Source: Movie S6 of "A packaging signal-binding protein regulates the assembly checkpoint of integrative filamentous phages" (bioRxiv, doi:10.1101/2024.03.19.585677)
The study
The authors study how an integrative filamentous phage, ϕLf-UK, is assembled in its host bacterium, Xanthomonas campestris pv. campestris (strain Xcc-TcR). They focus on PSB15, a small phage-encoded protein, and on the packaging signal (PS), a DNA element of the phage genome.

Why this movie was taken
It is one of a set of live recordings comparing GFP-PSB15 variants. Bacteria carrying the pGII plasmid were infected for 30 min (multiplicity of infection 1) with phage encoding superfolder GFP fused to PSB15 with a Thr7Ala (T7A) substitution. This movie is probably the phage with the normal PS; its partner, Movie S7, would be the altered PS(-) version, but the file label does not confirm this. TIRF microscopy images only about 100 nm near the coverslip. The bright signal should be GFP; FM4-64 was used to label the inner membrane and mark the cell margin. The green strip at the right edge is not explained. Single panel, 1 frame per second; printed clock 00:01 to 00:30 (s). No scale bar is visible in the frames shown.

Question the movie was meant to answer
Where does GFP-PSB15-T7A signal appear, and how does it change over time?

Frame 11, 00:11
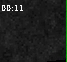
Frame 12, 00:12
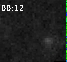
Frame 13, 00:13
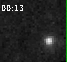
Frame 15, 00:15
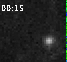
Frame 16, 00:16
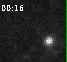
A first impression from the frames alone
GFP-PSB15-T7A makes finite, repeated visits to the TIRF layer: dark, about 10 s visible, about 6 s mostly dark, then back. Frames: nothing is seen at the site at 11 s. A soft patch appears at 12 s, a bright focus holds from 13 to 20 s, most of it is lost at 21 s and it is gone at 22 s. A soft patch returns at 26 s and a growing focus at 28-30 s. The rises are too fast for new superfolder GFP to be made and mature, so existing protein must arrive or become visible. Inference: T7A still permits access to the membrane region, but capture or retention may be intermittent. That would fit threonine 7 stabilising a docked PSB15 complex rather than being needed to reach the envelope. One event and one truncated event, with no wild-type dwell time in this movie, cannot show that the dwell is shortened.

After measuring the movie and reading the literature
Brief GFP-PSB15-T7A spot, then a shifted second one
In one movie a mutant phage protein lights up for about ten seconds at the end of a bacterium, much as the normal protein does, and a few seconds later a second spot grows about a quarter of a micrometre away in an image that has been shifted and rotated, so the movie does not show the same spot returning.

Untested first: the movie has no membrane channel, unregistered frames or GFP-free control, and its second event is cut off. It cannot say whether the second spot belongs to the same cell, pole or complex.

PSB15 brings the phage packaging signal to the inner membrane and must then let go. The movie asks whether the T7A form still appears there and for how long.

The first event is real. A focus appears at 12 s, is bright from 13 to 20 s, halves and recovers at 17-19 s, is faint at 21 s and gone at 22 s. A second source is weakly detectable from 25 s and grows through 28-30 s. Both are well above noise and unsaturated.

"Repeated visits" is not established. The foci lie 6.9 pixels apart, about one spot width (about 0.24 um by the figure's scale bar), with fit errors of 0.1 pixel or less. When the second is bright the first site has no positive signal. Between them the image was shifted and tilted 6-8 degrees. Matching the faint haze before and after suggests the scene moved opposite to the spot, but the match is weak. A separate punctum at the same pole is my preferred reading at about 45%; a neighbour, or the same complex after movement, remains possible. A bright return to the same place was seen in 0 of 6 movies.

The biology proposed also fails. The one wild-type movie has two events, about 8 s and 5 s, with about 12 s between them without a bright focus (Fig. 6B). So on/off behaviour is not special to T7A, though one movie cannot give equal statistics. The paper's means are 8.23 s for wild type and 9.23 s for T7A, against about 26 s for F15A and for wild type with altered signal. The single F15A and PS(-) movies agree, about 25-27 s on. T7A has normal liposome binding, PS affinity and yield. The authors infer that DNA binding helps release; their tables disagree on whether wild type binds PS(-), so that mechanism is theirs, not shown here.

The first event is plotted in Fig. 6E; my trace matches my reading at r=0.989. The second, about 18-37 on that scale against a threshold of 10, is not in the trace. This may be ROI choice. It does not weaken the dwell result, because a truncated event has no measured end.

Nearest known work is the source paper itself. What is left is one unplotted focus in one movie, of unknown origin: modest interest. Unregistered frames with FM4-64 would decide.

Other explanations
1. Same complex returns to the same site (first reader): about 0.12. For: similar width, short gap. Against: 6.9 px offset, no positive light at A in f28-30, raw-edge distance differs by about 7 px, and haze matching moves the wrong way. Survives only if the cell or complex moved.
2. B is in a neighbour or outside the cell: about 0.28. For: B maps on or just outside the outline; other foci away from the marked focus occur in 2 of 5 other movies (S1, S7). Against: those are mostly 30-65 grey, B reaches 170.
3. Focus or illumination change darkens the field: about 0.1 as the cause of A's loss. In S1 and S7 other faint foci remain when the bright one is gone. In the main movie nothing in focus serves as a reference in f22-24, so it is not excluded; background falls about 29 to 25 and does not recover with B.
4. Stabilisation contributes to the offset: about 0.3 (can co-exist with others). Border jumps accompany focus loss in main, S1 and S5, but in S1 the border was already large at f10 while the focus was still fitted at its place. It cannot create B's light.
5. Autoblinking: under 0.1; seen at bacterial edges with 488 nm in another species; no GFP-free movie to test it.
6. Bleaching of A: unlikely alone; A halves at f18 and recovers, S2 lasts 94 s.

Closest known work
Nearest: the source preprint 10.1101/2024.03.19.585677 (opened): same movie, first event, dwell and WT comparison. Left as new: only that a second focus, above the paper's own threshold, is missing from Fig. 6E; its origin is untested.
PMC9228878 (opened, keyword passages): M13 G1p/G11p assembly complex by biochemistry, AFM and EM; no live GFP puncta in the passages found.
PMC6145920 (opened, keyword passages): autoblinking at bacterial edges, a rival; different species and method.
PMC5408679, PMC10480500, PMC8348161 (not opened; abstracts seen): phage assembly proteins, packaging-signal recognition, and cardiolipin attracting DivIVA.
Six searches returned no other PSB15 paper; they cover open-access titles and abstracts only.

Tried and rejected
Saturation: peak 249. Duplicate frames: none, mean differences 3.8-8.1. B already lit beside A: residuals -0.6 to 5.5 grey, no clear spot; the two-spot fit gives 11.5 at B in f21, likely A's skirt. Haze registration: positive control recovered the A-to-B offset as (-5,-5) against (-5.3,-4.2) expected, but rotation was poorly constrained; dark-to-dark result weak, r 0.50-0.57. Single-Gaussian fit at f27 failed. Fixed 3x3 site-A ROI would read 7-14 grey at f28-30, while the published trace is near zero, so the authors' ROI cannot be recovered. Full transforms from the border: only angle and one distance are available. Fig. 6A panels 17 and 21 look dimmer than movie frames 17 and 21 and differ in rotation, so outline mapping is approximate. Unopened S3 folder was not used.

